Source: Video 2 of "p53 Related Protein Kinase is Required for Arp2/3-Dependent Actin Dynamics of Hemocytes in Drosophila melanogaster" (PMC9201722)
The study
The authors use RNAi and overexpression in hemocytes, the motile immune cells of Drosophila, to ask whether the kinase Prpk has a role in actin filament dynamics, cell shape and membrane protrusions, and compare it with the Arp2/3 complex, which nucleates branched actin.

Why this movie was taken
It is one of a set of live recordings comparing control, Arpc4 RNAi, Prpk RNAi and active Cdc42 cells. This one shows a single representative hemocyte expressing RNAi against Arpc4, the p20 subunit of Arp2/3 (Cg-Gal4> LifeAct-GFP; Arpc4-IR), in primary culture from third-instar larvae, about 75 min after plating. The only marker is LifeAct-GFP, shown in greyscale, which labels F-actin. One confocal plane, chosen where the membrane extension was largest, 100x objective; stated interval 8 s, for about 12 min. The printed clock (minutes:seconds, upper left) runs from 00:00 to 11:40. Scale bar 5 µm.

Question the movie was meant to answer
How are actin and the cell edge organised in this cell, and how, if at all, do they change over time?

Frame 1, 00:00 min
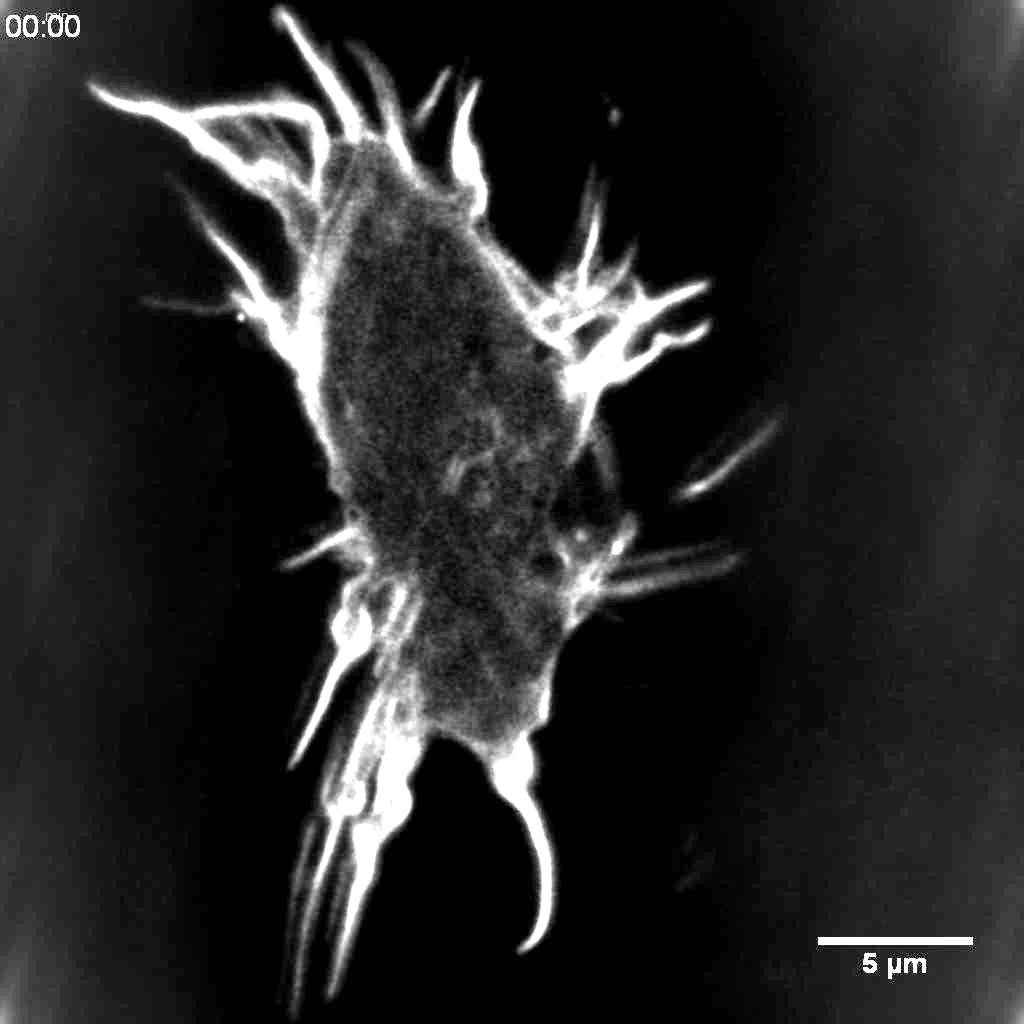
This Drosophila hemocyte is a macrophage-like immune cell, and its shape depends on how it assembles actin beneath the membrane. In control hemocytes spread on a flat surface, Arp2/3 is known to nucleate new filaments as branches on existing ones. This builds a dense network that pushes out a broad, ruffling lamellipodium, while formins and Ena elongate unbranched filaments that fascin bundles into filopodia. Arpc4 RNAi should deplete an Arp2/3 subunit, so the movie asks what edge the cell can build, and how it moves, when branching is impaired.

The cell is already in a spiky, poorly spread state. Its elongated body, about 20 by 8 µm, carries no continuous lamellipodium. LifeAct instead concentrates in tapering spikes, some 5–10 µm long, clustered at both ends and at a few sites along the flanks, with smooth or concave cortex between them. Several spikes splay from shared, thickened bases, and some are bent, so probably not all are firmly attached along their length. Small webs between spikes may be residual sheet or membrane stretched between bundles. The body holds only faint, diffuse F-actin. One spike appears disconnected, probably because its base leaves the confocal plane. Whether the spikes grow, retract or sway cannot be judged yet.

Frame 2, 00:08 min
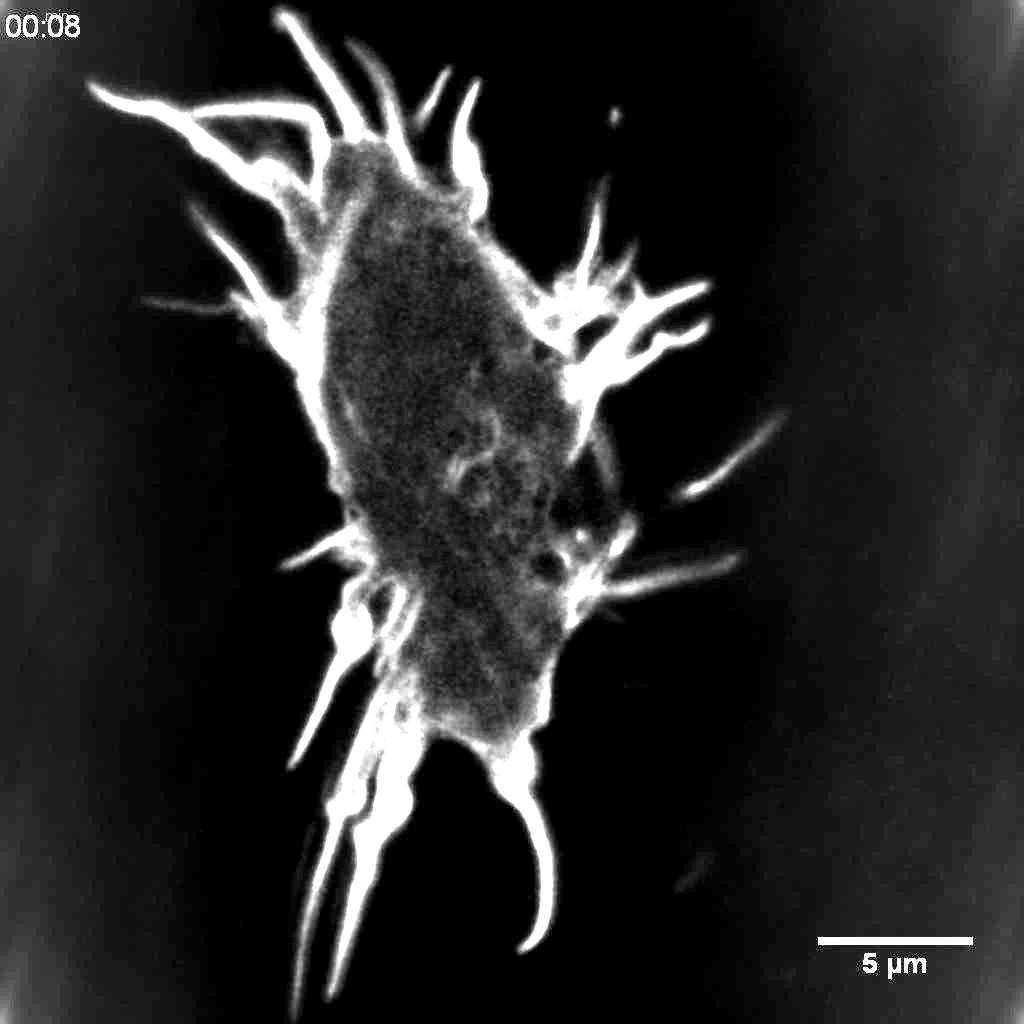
The hemocyte holds its spiky edge almost unchanged over these 8 s. The long spikes at both ends keep their lengths, bends and thickened bases, and the smooth cortex between them pushes out no lamellipodium. Tip displacement is at most a few tenths of a micrometre, so no spike is growing or shrinking faster than roughly 2 µm/min. Filopodia in other cells often extend at about that rate or slower, so this interval is too short to call the bundles static. It does argue against rapid sweeping or collapse.

Paired spikes on one flank become one, and faint companions beside the trailing bundles fade. This is not retraction: the first frame carries a second, displaced copy of the cell laid over the first, and that copy is now almost gone. Streaks in the largest fork vanish with it, but a fainter, diffuse patch of F-actin remains there, so a small residual web between bundles is still possible.

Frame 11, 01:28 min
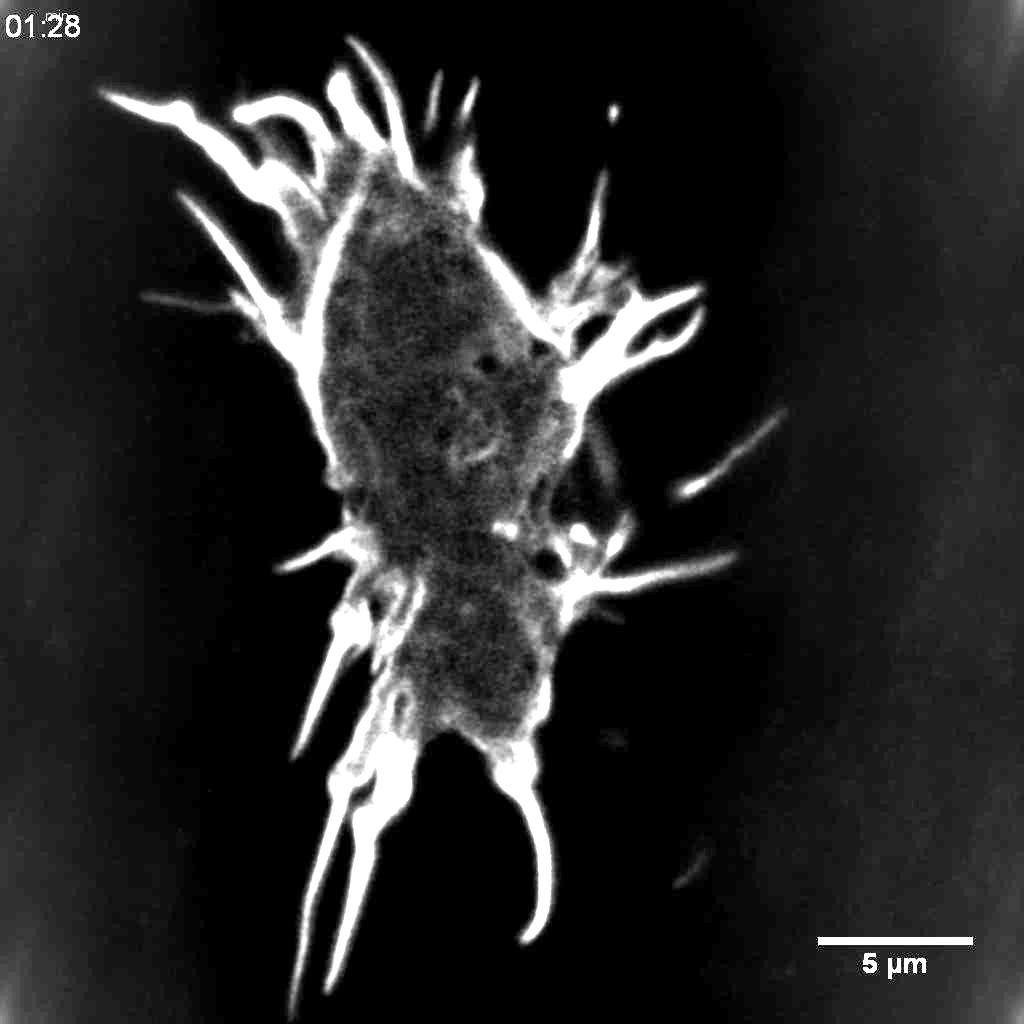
The hemocyte is remodelling individual spikes on an otherwise stable edge. At the most heavily spiked end, one straight spike swings toward its neighbour and shortens from about 5 to 2.5 µm, mostly between 00:35 and 01:19, becoming blunt. Its outer half fades in place before it disappears, which fits disassembly or tilting out of the single plane better than sliding inward. The arched spike beside it loses contact with the longest spike and ends as a free hook, its tip about 1.5 µm back.

At the other end, the longest trailing spike carries F-actin inward. A swelling near its base moves about 0.7 µm toward the body, roughly 0.5 µm/min, probably by retrograde flow or withdrawal of the bundle. Most other spikes move by less than about 0.5 µm, and no lamellipodium fills the gaps. On one flank the tips of a forked pair converge, while the dense F-actin at the neighbouring shared base thins into separate strands. Inside the body, a small actin spot appears and persists while a curved strand fades, so actin still turns over there. Whether the spot reflects residual Arp2/3 activity is unknown.

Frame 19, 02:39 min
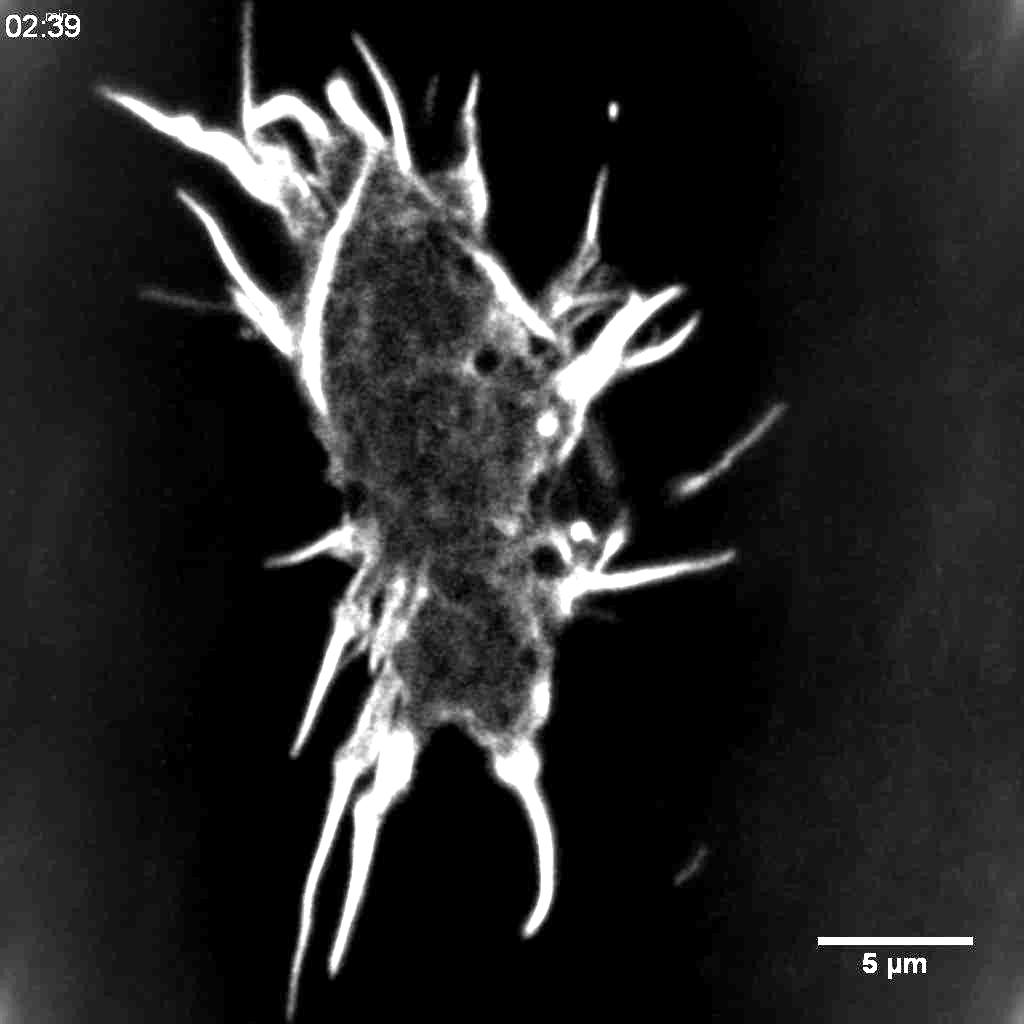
The hemocyte keeps its spiky architecture while F-actin appears at two discrete sites. At the most heavily spiked end, a thin, straight spike rises from near the hook's tip. It is faint from 01:37 and brightens until 02:39 along its whole visible length, nearly 4 µm, to the edge of the field. A bundle growing from its base would lengthen as it brightened, so an existing spike has more likely swung into the plane, although fast elongation by formin or Ena is not excluded.

Just inside one flank, a compact F-actin focus about 0.7 µm across emerges by 01:37, is bright by 01:55 and stays put. It could be local nucleation by residual Arp2/3 or another nucleator, or a vertical bundle seen end-on. The earlier body spot and curved strand meanwhile fade; the spot has lasted about 2 min.

The forked pair's tips separate again, as the upper arm shortens by roughly 0.6 µm and thickens, so their convergence was reversible. The basal swelling on the longest trailing spike moves another 0.5 µm inward. Most other spikes hold, and no lamellipodium forms.

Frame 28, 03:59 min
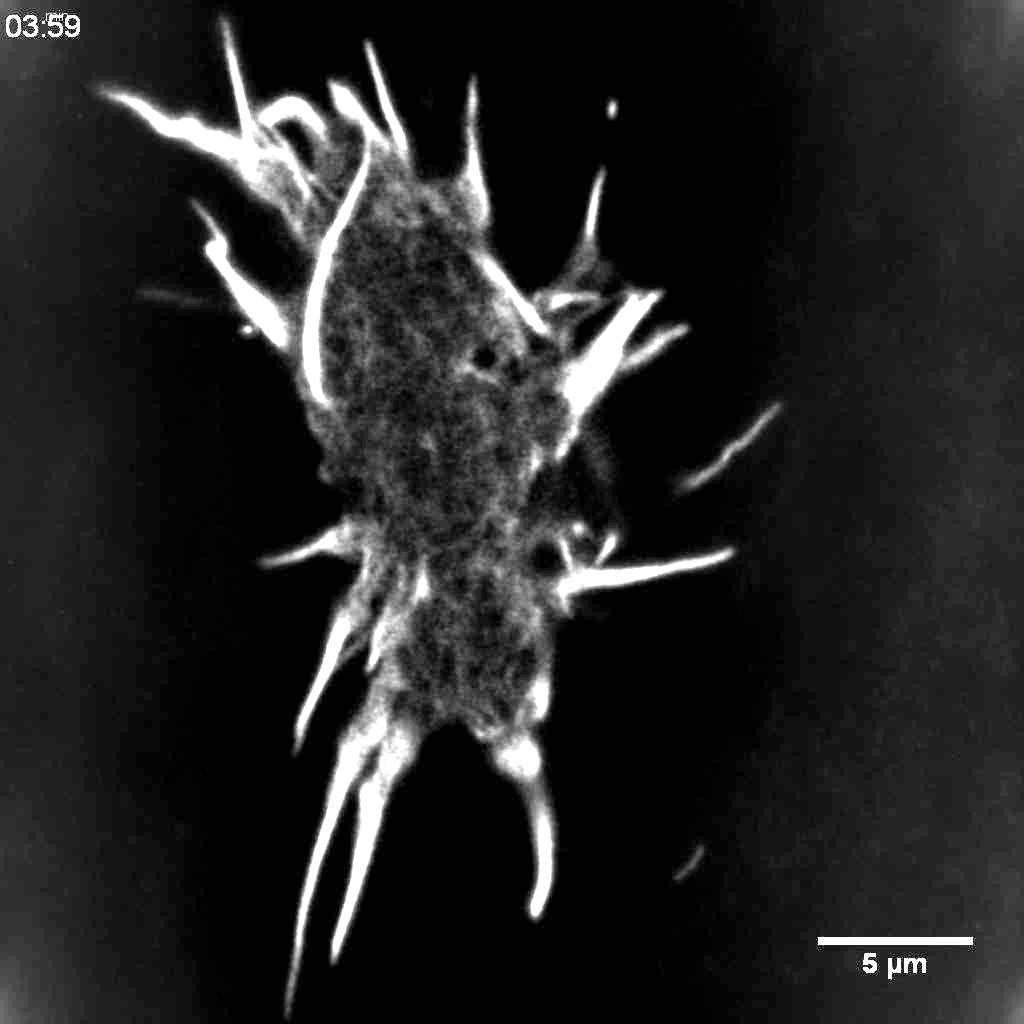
The hemocyte is now dismantling or withdrawing actin structures more than building them. The compact focus inside the flank dims from about 03:15, is faint by 03:32 and is gone by about 03:50, giving a visible lifetime near 2 min. It fades in place while neighbouring bundles stay sharp, which fits local disassembly but does not exclude a vertical bundle leaving the plane. A second spot beside the lone flank spike fades more slowly.

One long spike near the heavily spiked end buckles: by 03:32 a knob marks a kink, beyond which a thinner tip has drawn back about 0.5 µm. Rearward pull or membrane compression on a poorly anchored bundle could do this. The curved trailing spike and the upper arm of the forked pair also shorten by about 0.6 µm, while the swelling on the longest trailing spike keeps moving toward the body. Inward transport or withdrawal therefore affects several bundles. The newly seen spike persists but swings sideways by about 0.5 µm, so swinging into the plane remains plausible.

A patch of diffuse F-actin fills in between spike bases at the heavily spiked end, but no lamellipodium advances from it.

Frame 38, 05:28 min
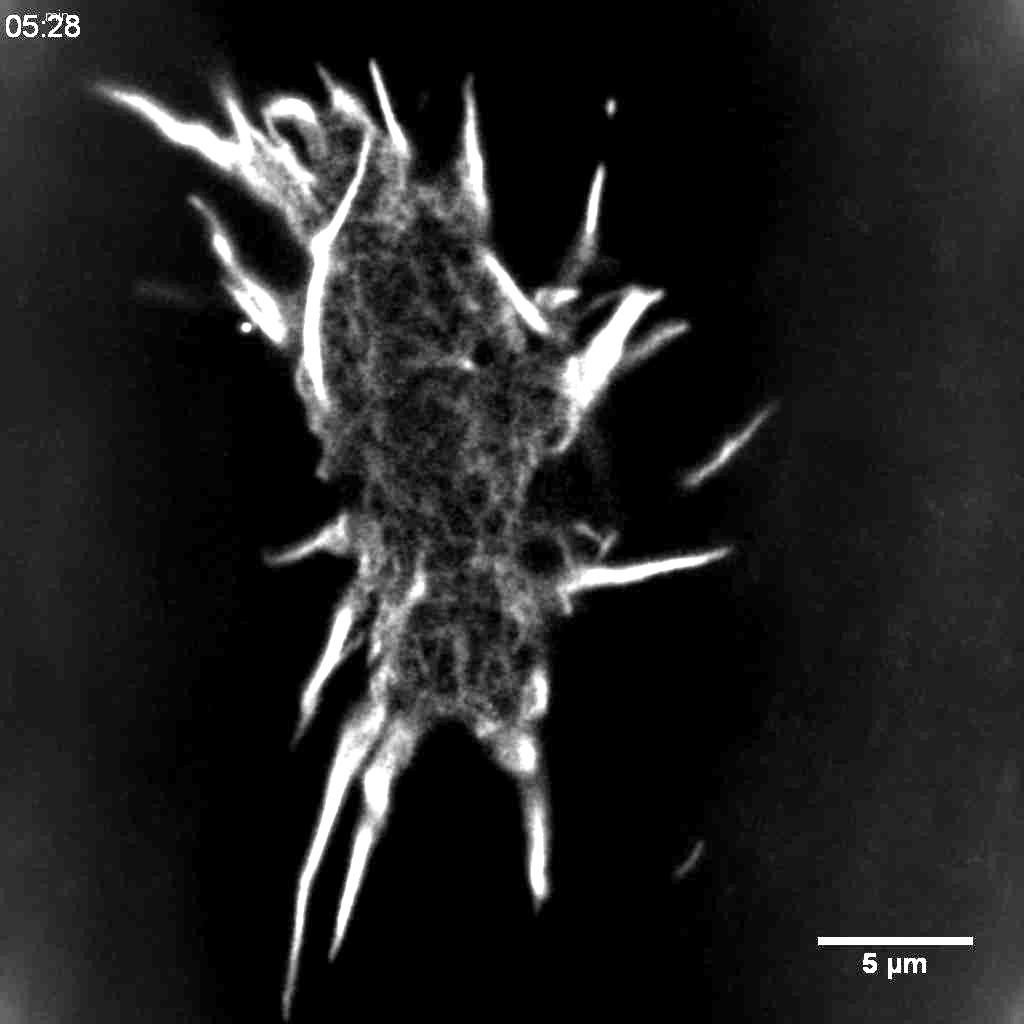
The hemocyte is withdrawing spikes and reorganising its internal actin, while most of the spiky edge persists. The thin straight spike beside the longest one, first seen at 01:55, recedes by nearly 2 µm while dimming along its length. Its base stays visible, which fits tip disassembly or retrograde flow, although tilting out of the plane could contribute. Nearby, the blunted spike shows a thin new tip of about 0.5 µm, so shortened bundles may regrow, while its neighbour draws back by a similar amount.

In two trailing spikes the thick bundle pulls back toward the body by about 0.6–0.8 µm and a thin, dim shaft is left beyond it. Their tips hardly retreat, so the bundle withdraws more than the protrusion does. The long bundle along the body's flank acquires a kink by about 04:43 that sharpens afterward, suggesting that buckling is not limited to free spikes. Dense F-actin at the forked pair's base loosens.

Within the body, a change toward fine strands around darker pores, building gradually over earlier minutes, is largely complete by about 04:43. This could be cortical coarsening by bundling or contraction, or slow focal drift. No lamellipodium forms.

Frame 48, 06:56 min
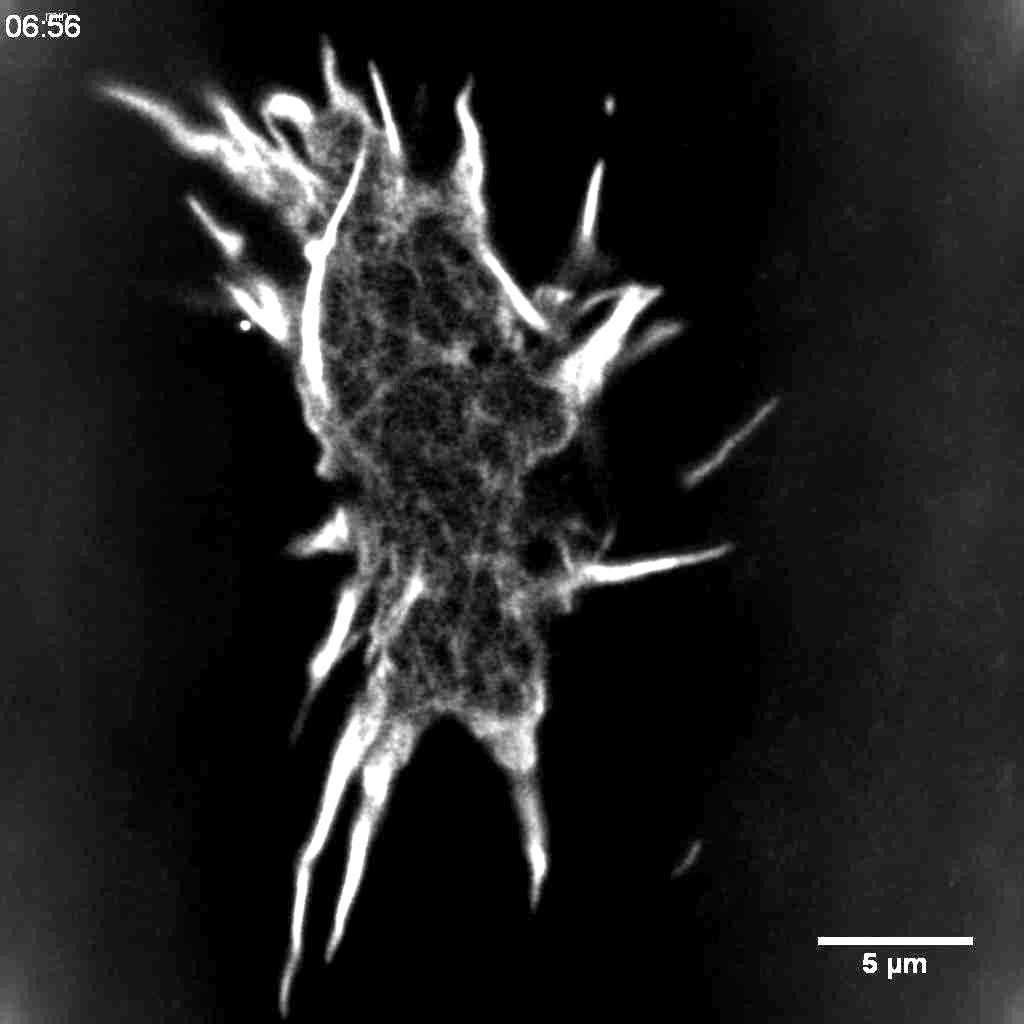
The hemocyte is regrowing one spike while others buckle, withdraw or lose continuity. The blunted spike at the heavily spiked end lengthens by about 0.7 µm, roughly 0.5 µm/min. This fits renewed bundle elongation; in Drosophila macrophages, Dia and Ena can extend Arp2/3-independent filopods [PMC7262594]. The spike that kinked earlier separates by 06:12 into a basal stub and a stationary outer segment. Severing at the kink, perhaps by cofilin, could cause this, but so could its middle arching out of the plane.

Bends now appear in another spike at this end and in a long trailing bundle, while the flank bundle develops a knob at its kink. The shortest trailing spike withdraws its thick bundle by about 1.2 µm, at up to 0.8 µm/min, yet a thin shaft still reaches the old tip. The curved trailing spike does the same more slowly. A small spike on the flank opposite the lone one shortens by about 0.7 µm.

Inside, the porous texture holds, and a curved strand links one flank to a dense actin spot beside a round, actin-free void. Still no lamellipodium forms.

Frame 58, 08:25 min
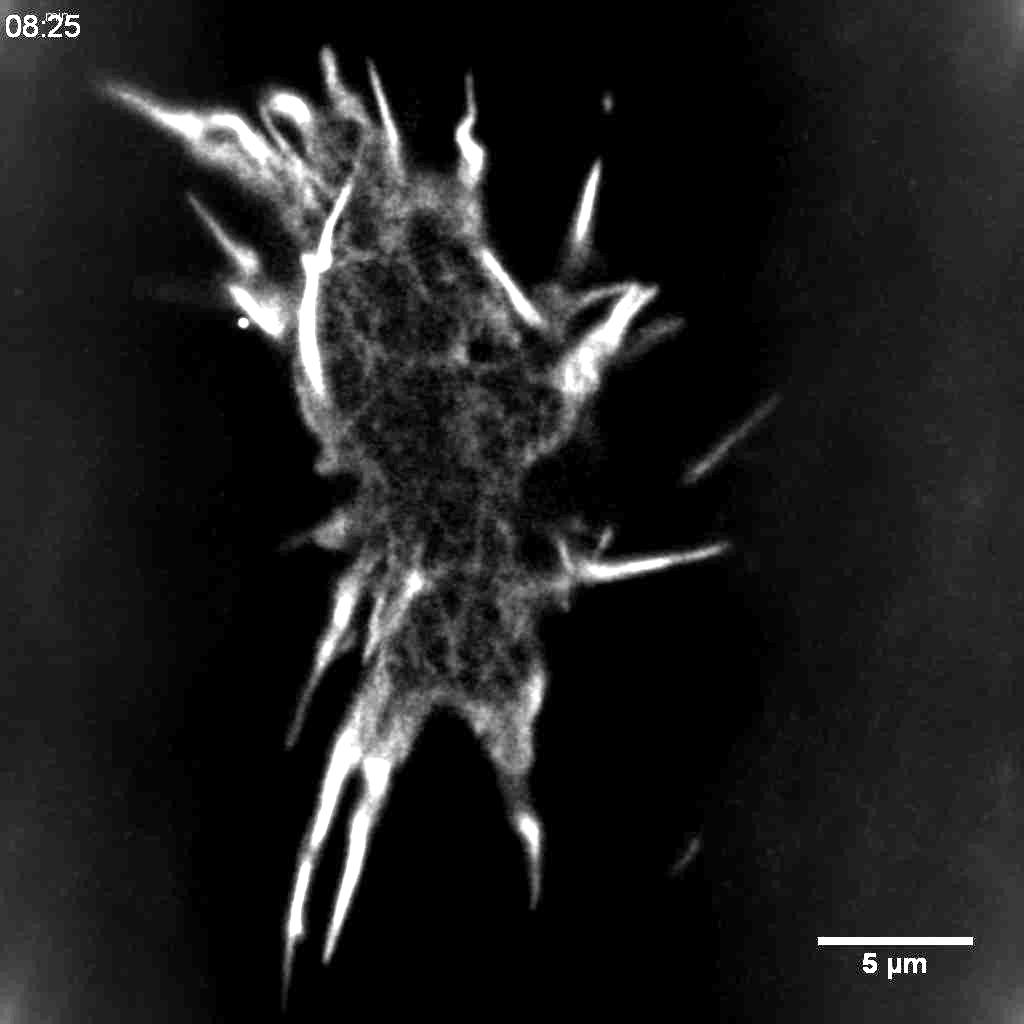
The hemocyte is under increasing buckling along its long bundles, and its inner actin strands are turning over again. The spike continuous with a flank bundle bends progressively into a sharp S. By 08:25 a dim gap separates it from that bundle, so the filaments there have probably thinned, broken or left the plane. At the heavily spiked end, the spike first seen at 01:55 loses its free tip and becomes an arch against the longest spike. One long trailing bundle gains a knob near its tip. The curved trailing spike thins near its base, and its remaining bright segment moves about 1 µm toward the body while the tip stays fixed. Bundles pulled inward while held farther out could deform this way; in other cells, twist accumulating in the actin shaft also buckles filopodia [PMC8960877].

The outer segment that seemed severed now extends back almost to its basal stub, so the earlier gap more likely reflected out-of-plane bending than a lasting cut.

The strand linking the flank to the dense spot beside the void sharpens by 07:41, then fades, while the surrounding porous network persists. Still no lamellipodium forms.

